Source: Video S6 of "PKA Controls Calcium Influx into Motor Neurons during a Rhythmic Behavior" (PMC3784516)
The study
The defecation motor program is a rhythmic behaviour, about every 50 s in wild type, that includes a posterior body wall muscle contraction (pBoc) and an enteric muscle contraction (Exp). GABAergic neurons AVL (head) and DVB (tail) control Exp. The authors alter the kinase PKA in GABAergic neurons and test its role in this behaviour and in DVB calcium.

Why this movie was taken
It shows DVB in a live young adult expressing constitutively active PKA in GABAergic neurons (unc-13(s69); vjIs58; vjIs102). unc-13(s69) nearly paralyses the worm for imaging and lengthens the cycle. Green is GCaMP3, a calcium indicator (brighter when calcium rises), expressed in DVB and AVL. Single panel, tail region, widefield fluorescence, 40x oil objective. DVB has a cell body, an axon and a synaptic region where it innervates enteric muscles; nothing is labelled in the frames. Recorded at 4 frames per second; printed clock 00:02:36.756 to 00:03:01.758 (about 25 s). No scale bar.

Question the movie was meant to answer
Does GCaMP3 fluorescence in DVB change during this clip, and if so when, where and for how long, and is there any accompanying tail movement?

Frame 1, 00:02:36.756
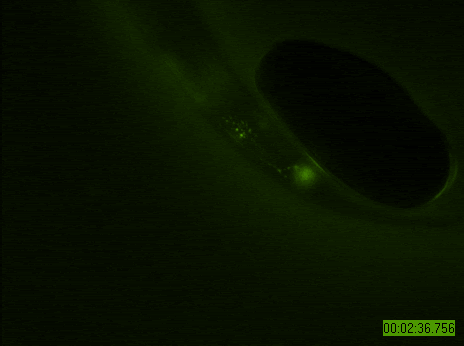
DVB, a GABAergic motor neuron in the tail, is seen here at an apparent baseline, which later frames must confirm. GCaMP3 fills a round, modestly bright soma, with a thin beaded process beside it. Those beads lie where DVB's neurite meets the rectal region and are the best candidates for its synaptic region on the enteric muscles. The cluster of puncta farther ahead sits within the posterior gut and is probably autofluorescent gut granules.

From other work, the intestine is the pacemaker: its calcium oscillations accompany pBoc, and a peptide it releases, NLP-40, acts through the receptor AEX-2 to excite AVL and DVB. Their GABA is unusually excitatory, acting through EXP-1 on enteric muscle to drive Exp (PMC9120479). PKA is a natural effector if AEX-2 signals through Gαs and cAMP, so locking it on in these neurons asks whether DVB still waits for the gut's cue or fires at other times.

The unc-13 mutation nearly paralyses the worm, but in companion clips of the same background the tail still makes a clear pBoc and a clear Exp. Both steps should therefore be visible here if they occur. One frame cannot reveal absolute calcium or movement. The present soma and bead levels, and tail position, are the reference.

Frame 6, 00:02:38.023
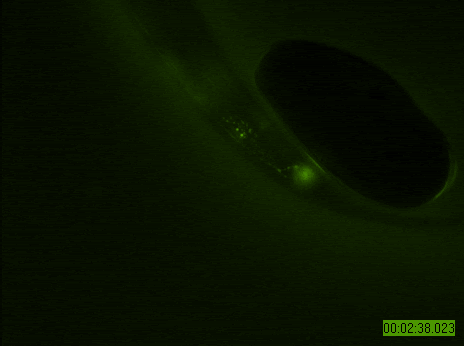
DVB stays quiet over these 1.3 s: soma GCaMP3 holds at its starting level, and neither the beaded process nor the distal puncta brighten beyond frame-to-frame flicker. The beads beside the soma look marginally crisper, which is more likely a slight focus change than local calcium entry. This supports treating the opening level as a short-term baseline, although a steady calcium level that is already raised would look the same.

The tail also holds still, so the gut has not triggered a visible pBoc in this interval. Constitutively active PKA is therefore not driving continuous calcium spikes large enough to see here. If the kinase makes DVB more excitable, it probably does so by favouring discrete events, which would still need a trigger or a spontaneous threshold crossing. So brief a quiet stretch cannot tell whether DVB is waiting for the gut's cue or is simply between spontaneous firings.

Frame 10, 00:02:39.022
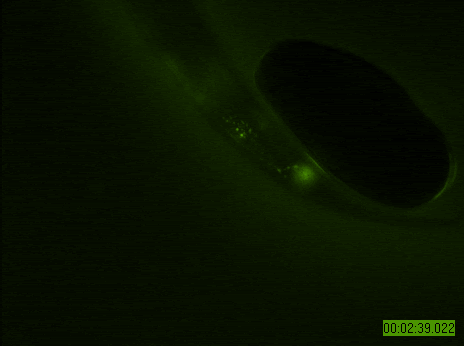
DVB remains at rest for another second: GCaMP3 in the soma and the beaded process stays within its earlier flicker, and the tail does not shift, so neither a calcium transient nor a pBoc has begun. The quiet stretch now lasts about 2.3 s, with no slow climb in the soma that would suggest calcium building toward a threshold.

The beads next to the soma stay steady too, so there is no sign of local calcium entry at the probable synaptic region ahead of the soma. The gut puncta do not change either, and serve as a reference for focus and exposure. Sampling every quarter second should catch a large GCaMP3 transient, since this indicator typically decays over several hundred milliseconds, but small or single-channel events would be missed. Whether constitutively active PKA makes DVB fire out of step with the gut is still untested here, because the gut's own cue has not shown itself either.

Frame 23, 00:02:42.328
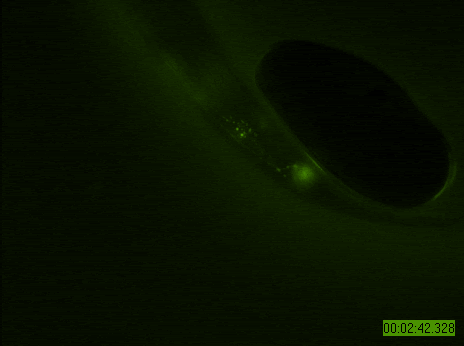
DVB stays silent for another 3.3 s: GCaMP3 in the soma and the beaded process remains within its earlier flicker, with no ramp or brief spike. Soma, beads and gut granules creep together by a very small fraction of a soma diameter, which fits slow residual body movement and is far too little for a pBoc.

The quiet baseline now spans about 5.6 s, so with PKA locked on, DVB can still sit at a stable resting calcium level. Probably, raised kinase activity alone does not hold its calcium channels open, and opposing conductances keep the cell below threshold between events.

The still tail is becoming informative, but not yet decisive. Exp usually follows pBoc by roughly 3 s in freely behaving worms, whereas in companion clips of this unc-13 background the DVB spike and Exp came about 6 to 8 s after pBoc began. A DVB transient starting now could therefore still belong to a pBoc just before the clip, although a tail relaxing from one should be moving back, and this tail is not.

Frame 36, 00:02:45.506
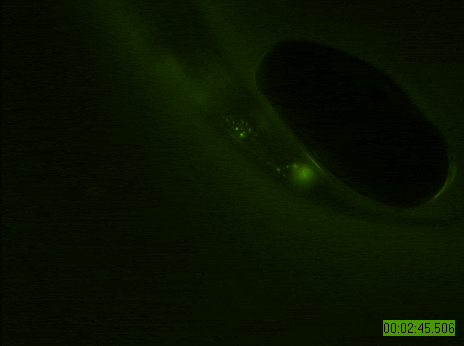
DVB is still at rest after 3.2 more seconds. Soma GCaMP3 stays within its earlier flicker, and no calcium rise spreads along the process or into the distal puncta. The beads and the thin stretch of process beyond them look slightly sharper, but the cuticle edge beside the soma shifts and changes sharpness too, so a small focus or posture change explains this better than calcium entry.

The gut has not triggered a visible pBoc either, as the tail outline and the spacing between soma and puncta hold. The quiet baseline is now about 8.7 s, several times longer than GCaMP3 usually takes to decay, so the opening level is unlikely to be the tail of a transient just before the clip. With PKA locked on, any extra DVB firing must be spaced by at least this long here. Whether the next event will need the gut's cue remains open.

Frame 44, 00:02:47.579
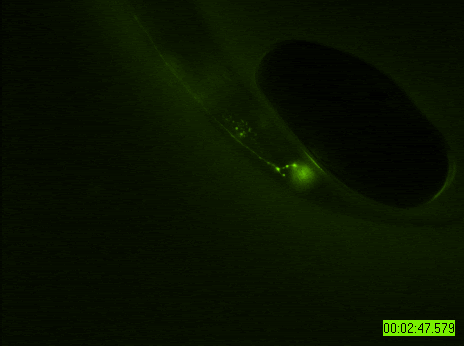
DVB now fires: after about 10 s of rest, calcium enters its beads first, with a faint rise by 02:46.772, half of the response by 02:47.038 and nearly all of it by 02:47.252. The axon follows about one frame later, becoming visible by 02:47.252 as a continuous line running forward far past the gut granules. The soma lags most, having brightened only modestly by 02:47.579. This order suggests that the event starts in the beads, DVB's probable synaptic region, where calcium channels may be dense and the small volume fills quickly. AVL also carries GCaMP3 and its axon ends near here, so part of the anterior line could be AVL's.

The gut granules do not brighten, which argues against a focus or exposure change; the cuticle edge does brighten beside the soma, probably as scattered soma light.

The tail stayed still throughout the preceding 10 s, longer than the 6 to 8 s between pBoc and DVB spike in companion clips, so DVB probably fired without the gut's normal cue. Locked-on PKA may help bring DVB to threshold by itself. No Exp follows either, although in companion clips the tail jumps within one or two frames of the spike. This DVB event has thus failed to drive a visible enteric contraction.

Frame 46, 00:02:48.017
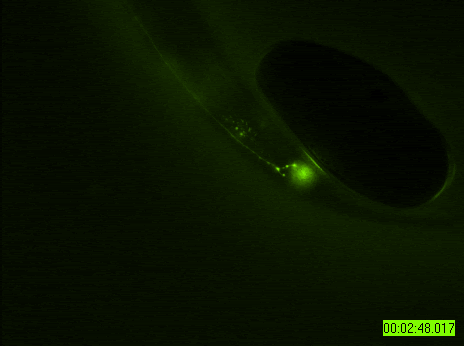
DVB's calcium response now builds in the cell body: over 0.44 s soma GCaMP3 climbs steadily, to more than twice its resting signal, while the beads hold their bright level and the axon beyond them brightens slightly further. The beads thus reached a plateau early, and the axon is still close to its peak, as the soma is filling.

This lag probably reflects geometry. Thin processes have much membrane for their volume, so calcium entry fills them quickly, whereas the larger soma integrates entry more slowly. GCaMP3's own kinetics add some delay, and calcium stores may contribute.

The gut granules do not brighten, so a general rise in exposure is unlikely; the cuticle edge brightens in step with the soma and probably carries its scattered light. The tail stays still, about 1.3 s after onset, with neither pBoc nor Exp visible.

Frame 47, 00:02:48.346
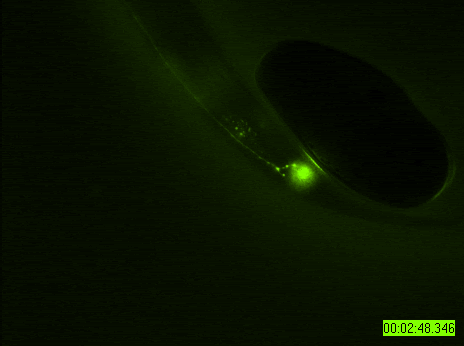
DVB's cell body keeps loading with calcium: in 0.33 s soma GCaMP3 makes its largest step yet and its centre reaches display saturation, so the true peak may be hidden from here on. The beads beside the soma hold their plateau and the axon beyond them edges up rather than fading. About 1.6 s after onset, the neurites are therefore at or near their peak while the soma still climbs: the soma lags on the rise, but the neurites have not begun to clear.

Other recordings show that DVB fires calcium-based action potentials only about 0.36 s wide (PMC9120479). Neurites held bright for over a second could reflect a longer depolarisation, a short burst or slow indicator decay, which GCaMP3 cannot separate. The soma's continued rise could reflect ongoing entry, release from stores or indicator lag.

The cuticle edge brightens along with the soma while the gut granules do not, favouring scattered soma light over a focus change. The tail remains still, with no pBoc or Exp.

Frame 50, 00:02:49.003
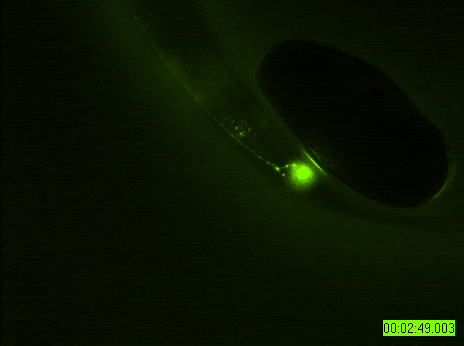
DVB's cell body is still loading calcium while its neurites stay near their maximum. Over 0.66 s the saturated core of the soma widens, mostly in the last step to 02:49.003, and the unsaturated light around it grows as well. The beads hold level, and the axon beyond them dims only slightly from its peak. Calcium entry or release therefore probably continues across the neuron about 2.3 s after onset, with the soma catching up on neurites that filled first.

The thin neurites hold too little volume for their calcium to fill the soma by diffusion, so the soma probably has its own supply, through channels in its membrane or from internal stores. Slow spread into the nucleus, which occupies much of a worm neuron's soma, could also prolong the rise if the indicator enters it. Saturation hides whether the centre has reached a plateau.

The tail still shows neither pBoc nor Exp.

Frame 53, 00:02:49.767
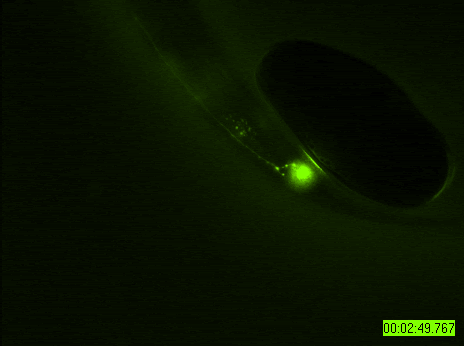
DVB's cell body has reached a plateau: over 0.76 s the saturated core of the soma holds its size within flicker, and the unsaturated light around it does not fall. The beads and axon look slightly fainter, but the gut granules lose a similar fraction of their sharpness, so a small focus change can explain this and no clearance is established. The rise of soma calcium therefore ends about 2.5 to 3 s after onset, later than in the neurites.

Calcium entry and removal are probably now close to balanced, with pumps, exchangers and stores matching what still enters. GCaMP3 unbinds calcium slowly and buffers it, so calcium itself may have turned earlier, and a clipped centre could hide a small change.

The tail stays still about 3 s after onset. In companion clips Exp moves the tail almost at once with the DVB spike, so this event has clearly passed without one, and no pBoc has followed. From other work, reliable expulsion goes with AVL and DVB firing together (PMC9120479), so DVB firing without AVL is one possible reason.

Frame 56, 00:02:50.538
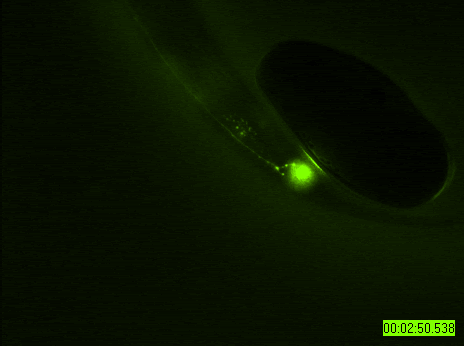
DVB holds its calcium near the maximum in the cell body and neurites alike. Over 0.77 s the saturated core of the soma stays as wide or gains a little, and the beads and axon recover slightly. The gut granules sharpen by a similar fraction, so much of this small gain is a return of focus rather than new calcium entry.

Entry and removal are probably close to balanced throughout the neuron, through lingering channel opening, store release or slow exchange with the nucleus. A calcium-loaded, saturated indicator could also hide a fall already under way in the soma. The beads are not clipped, however, and they too stay bright, so a sustained response is not merely a saturation effect. DVB action potentials recorded elsewhere last a fraction of a second (PMC9120479), so a plateau this long suggests prolonged entry, repeated spikes or slowed removal, any of which active PKA might favour.

About 3.8 s after onset, the tail still shows neither pBoc nor Exp.

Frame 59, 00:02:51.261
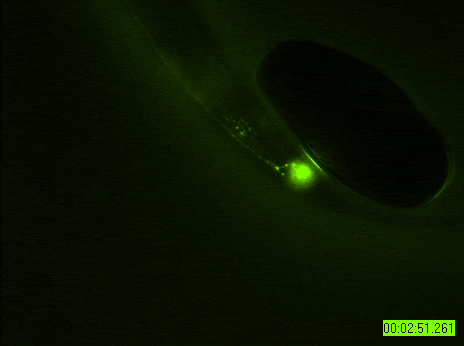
DVB stays loaded with calcium, with at most a first hint of clearance. Over 0.72 s the saturated core of the soma holds or narrows very slightly, a change close to its flicker, so I would not call it a decline. The beads dim marginally and the axon beyond them fades a little but stays easy to trace, both close to flicker.

The neuron has now stayed bright about 4.5 s after onset, longer than GCaMP3's unbinding alone should explain. Its calcium is therefore probably still raised, through residual entry, store release or slow removal from a large, indicator-buffered volume. In a companion wild-type clip the synaptic region stays above half its peak for only about 1 s, whereas in a regular cycle of a worm with active PKA it stays high for over 5 s. The long plateau here thus fits locked-on PKA prolonging DVB's response, although single clips cannot give its size.

The tail still shows neither pBoc nor Exp, so no contraction has accompanied this DVB event so far.

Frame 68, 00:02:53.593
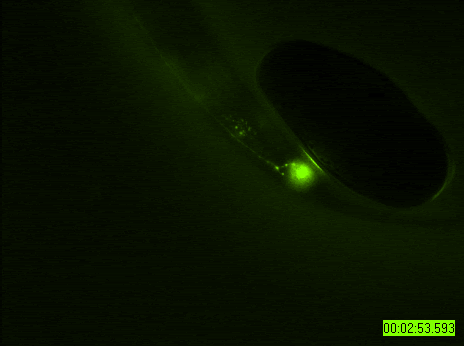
DVB's plateau ends and the whole neuron begins to clear calcium. For most of these 2.3 s the soma and beads stay near their maximum, with only a gradual loss in the neurites; then, from about 02:53, the saturated core of the soma narrows, and beads and axon drop by roughly a quarter from their plateau. The axon beyond the beads remains traceable. The cuticle edge beside the soma dims too, consistent with less scattered soma light, while the gut granules hold, so focus is not the cause. The event is now about 6.9 s past onset.

A fall that starts together in all compartments, without a second rise, suggests that calcium entry has weakened across the neuron, so that pumps, exchangers and stores now outpace it. The clipped centre still hides the soma's decay rate. Locked-on PKA has therefore not kept DVB's calcium permanently high, although it may have lengthened the plateau.

The tail still holds position, with no visible pBoc or Exp. A gut cycle arriving late, after DVB fired, is thus also not seen so far.

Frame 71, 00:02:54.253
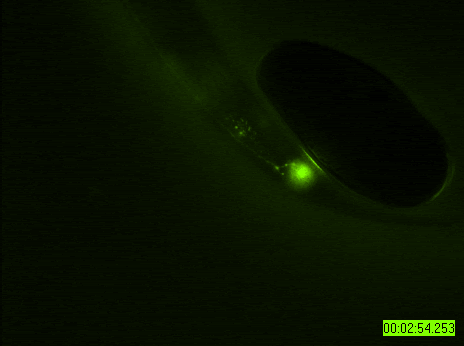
DVB continues to clear calcium, and its neurites now fall faster than its cell body. Over 0.66 s the beads lose about a third of their response and come to roughly half of their plateau, and the axon drops by more than half to a faint, broken trace. The soma falls by only about a sixth: its saturated core narrows and its margin becomes more graded. The gut granules stay about as sharp, so focus loss is unlikely to explain the fall.

This is the neurites' steepest drop, about 7.5 s after onset. It probably reflects entry into the axon and synaptic region shutting off, after which a high membrane-to-volume ratio lets pumps and exchangers empty them quickly. The larger, indicator-buffered soma empties more slowly. The beads had stayed close to their plateau for some 5 s before this, so prolonged entry is more likely than sluggish removal to account for their long response.

No second rise interrupts the decline, and the tail remains still, with neither pBoc nor Exp.

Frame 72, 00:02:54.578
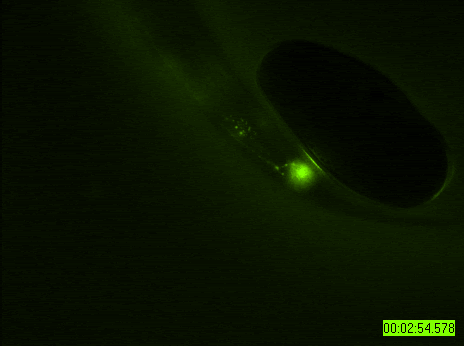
DVB keeps clearing calcium over this 0.33 s, with its neurites continuing to drop faster than its cell body: the beads dim somewhat, the links between them break up, and the axon beyond is nearly lost over much of its length. The soma falls more gently, its saturated core slightly smaller and more mottled as clipping eases. The gut granules do not dim, so focus or exposure is unlikely to account for this.

The quicker neurite fall, about 7.9 s after onset, probably means that residual entry has nearly ended there and that pumps and exchangers now act almost unopposed. The indicator may also contribute: GCaMP3 binds calcium cooperatively, so its signal can fall slowly near saturation and then more steeply as calcium drops into its sensitive range.

The tail stays still, with neither pBoc nor Exp.

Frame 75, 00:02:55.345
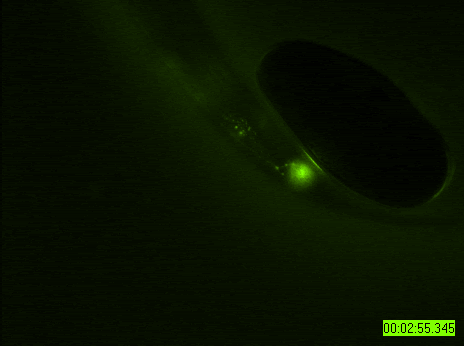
DVB's cell body now clears visibly: over 0.77 s its saturated core shrinks to a small mottled patch and the surrounding signal grades outward. The fall looks fast at the centre because clipping is easing and a previously hidden decline is becoming visible. The unsaturated light around the core declines smoothly, with no speed-up, to about half of its plateau.

The beads lose about another third of what remained and the axon beyond them fades to near its resting level. The gut granules hold steady, again arguing against a focus change. All compartments falling together, about 8.6 s after onset, suggests that calcium entry has largely stopped throughout the neuron. The soma trails the neurites by about 1 to 1.5 s in reaching half of its response, much as it did on the rise. Pumps and exchangers are probably restoring rest even with PKA locked on, though the soma is still far above its starting level.

The tail remains still, with no pBoc or Exp.

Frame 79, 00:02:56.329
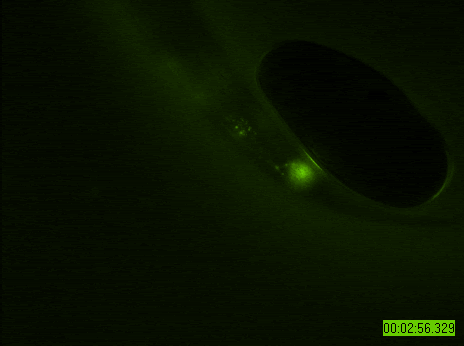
DVB is now clearing calcium from its whole volume, and its cell body has dropped out of saturation: over 0.98 s the clipped core disappears, leaving a graded, mottled soma that dims step by step without a rebound. The beads fall to about a tenth of their response and the axon beyond is back at its resting level. The cuticle edge dims with the soma, as scattered soma light should, while the surrounding tissue holds steady. The gut granules soften a little, so a slight focus change adds to the loss of the links between beads, but it is far too small to explain DVB's fall.

At about 9.6 s after onset, with no second rise, removal by pumps, exchangers and stores probably outpaces entry everywhere. The neurites are nearly at rest while the soma keeps about a third of its response, as expected if thin processes clear faster than a large, indicator-buffered cell body. DVB can therefore recover with PKA locked on, although this clip alone cannot show whether recovery is slowed.

The tail remains still, with no pBoc or Exp.

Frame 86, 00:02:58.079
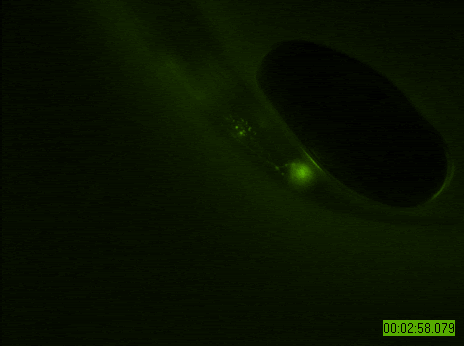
DVB is still clearing calcium from its cell body: over 1.75 s the soma loses roughly half of its remaining response and its bright centre contracts, without a rebound. The gut granules regain sharpness over the same interval, so a focus change would have worked against this fall and cannot account for it.

The beads lose the last few per cent of their response and settle at their opening level, and the axon stays at rest. At the end the links and the axon look slightly more continuous, but the granules are crisper too and the soma does not rise, so focus explains this better than new calcium entry.

Soma calcium thus outlasts neurite calcium by a few seconds, about 11.3 s after onset. The slower absolute fall fits removal by pumps and exchangers weakening as calcium drops, with indicator buffering drawing out the tail of the decay. The tail remains still, with no pBoc or Exp.

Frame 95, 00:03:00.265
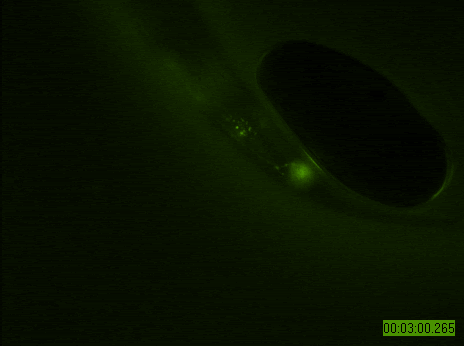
DVB's cell body is still slowly clearing calcium, now about 13.5 s after onset. Over 2.2 s soma GCaMP3 falls from about a fifth to under a tenth of its plateau response and its bright centre flattens, with no rebound. The gut granules hold, so focus and exposure are stable; the cuticle edge dims further with the soma, as scattered light should.

The beads and their faint links stay at their opening level, so the slight continuity seen at the start of this interval did not grow into a second calcium event. The neurites are at rest while the larger soma finishes its slow, indicator-buffered recovery. DVB thus shows one long transient in this clip so far, and locked-on PKA has not made it fire again within about 13 s. Slow calcium removal or a refractory period could both contribute to that spacing.

The tail remains still, with no pBoc or Exp.

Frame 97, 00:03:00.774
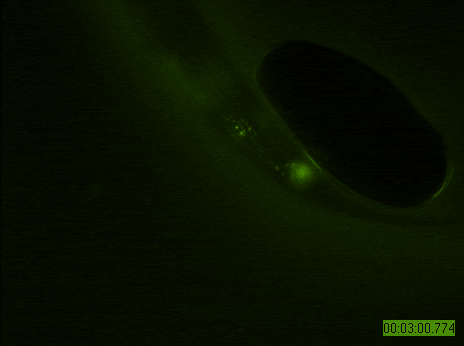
DVB is near the end of its recovery and changes little over this 0.5 s: soma GCaMP3 dims marginally and its centre flattens a little more, 13.5 to 14.0 s after onset, while the gut granules hold. The beads and the links between them look slightly fainter, but this is close to flicker or compression, so at most the neurites are losing their last residual calcium. The soma probably still holds some raised calcium, cleared slowly as pumps work near resting levels.

No second event has begun, and the tail remains still. The clip now covers about 24 s without a visible pBoc, from roughly 10 s before DVB fired to nearly 14 s after. Because the gut's cycle is about 50 s in wild type and longer in this strain, that silence is compatible with a normal gut rhythm. It supports DVB having fired between gut cues, as expected if locked-on PKA bypasses them, though one event without a control cannot prove that.

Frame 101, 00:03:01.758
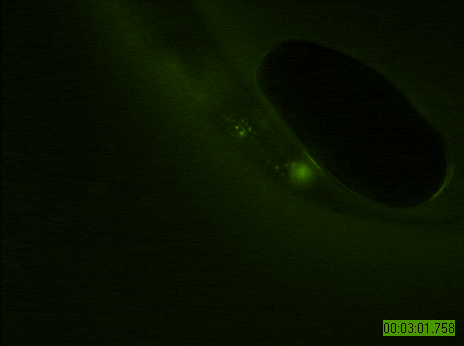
DVB stays near the end of its recovery, with almost no change in calcium over this last second. Soma GCaMP3 holds within flicker, a few per cent of its response above the opening level, and the beads beside it are at rest. At about 15 s after onset, the soma is probably still clearing a small residue too slowly to see over one second.

Across the clip, DVB rested for about 10 s, then produced one long transient: the beads rose first, the axon next and the soma last; all stayed high for several seconds, and the neurites then cleared about 1 to 1.5 s ahead of the soma, without a second event. The tail showed neither pBoc nor Exp throughout. A lone DVB event without a preceding pBoc fits locked-on PKA letting the neuron fire without the gut's cue, but frequency and cause need longer recordings and control worms. The missing Exp cannot be put down to unc-13, because companion clips show a clear Exp in that background. DVB firing without AVL, or outside a receptive phase of the enteric muscles, could explain it, but neither was recorded here.

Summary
In wild type, the gut's calcium rhythm accompanies pBoc; seconds later a gut peptide excites AVL and DVB, whose GABA excites enteric muscle to drive Exp (PMC9120479). Locking PKA on probably mimics the downstream part of that cue. Here DVB rested at a steady GCaMP3 level for about 10 s from 02:36.756. Calcium then rose in the beads beside the soma, DVB's probable synaptic region, faintly by 02:46.772 and half-way by 02:47.038. The axon followed by 02:47.252 and the soma reached half its response at about 02:48.1. All compartments then stayed high to about 02:53, with the soma display-saturated from 02:48.346. Axon and beads fell to half by about 02:54, the soma by about 02:55.4, leaving saturation just after 02:55.345. By 03:01.758 the soma was within a few per cent of rest. DVB can therefore restore resting calcium despite locked-on PKA. The tail drifted by a small fraction of a soma diameter, without visible pBoc or Exp.

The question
Yes: GCaMP3 rises once in DVB, beginning at about 02:46.7 in the beads, then the axon, then the soma. The beads stay above half their plateau for about 7 s, and the whole transient lasts roughly 13 to 15 s. In a companion wild-type clip the synaptic region stays above half its peak for about 1 s, and in a regular cycle with active PKA for about 5.5 s, so the event here is long, as expected if PKA prolongs the response. No pBoc precedes it within 10 s, longer than the 6 to 8 s between pBoc and spike in those clips, and no Exp accompanies it. In the companion clips pBoc and Exp, in the same unc-13 background, move the soma by at least about its own diameter, so either would have been obvious here. The missing Exp is therefore not explained by unc-13. The movie answers timing, place and movement clearly, but somatic amplitude poorly, because the soma saturates. It supports DVB firing between gut cycles, but one event without a control cannot show that PKA caused it.

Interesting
1. The order is beads, axon, soma on the rise, and the neurites clear about 1 to 1.5 s before the soma. This could mean excitation starting at the synaptic region, denser channels there, or simply faster filling and clearing of thin processes. The order is fairly certain, except that beads and axon differ by only about one frame; the cause is not. Faster imaging with a voltage indicator, plus calcium channel mutants such as *egl-19* and *unc-2*, could separate these.

2. Both the unclipped beads and the soma stay bright for several seconds, although recorded DVB action potentials last about 0.36 s (PMC9120479). Prolonged entry, repeated spikes, store release or slow removal could contribute, with indicator buffering stretching the soma's tail. I am fairly confident that calcium itself stays raised. Lower exposure, a faster indicator, and *unc-68* or *itr-1* mutants would test this, with worms lacking active PKA as controls.

3. DVB fires strongly yet no Exp follows. Other work finds reliable expulsion when AVL and DVB fire together, coupled by INX-1 gap junctions (PMC9120479), so DVB may have fired without AVL. The anterior line may include AVL's own GCaMP3-labelled axon, which leaves this open; the beads rising before the line weakly favours a start in DVB. Alternatives are weak GABA release or an unreceptive enteric muscle. Confidence is low; imaging AVL, DVB and enteric muscle together, with *inx-1* mutants or AVL silenced, would help.

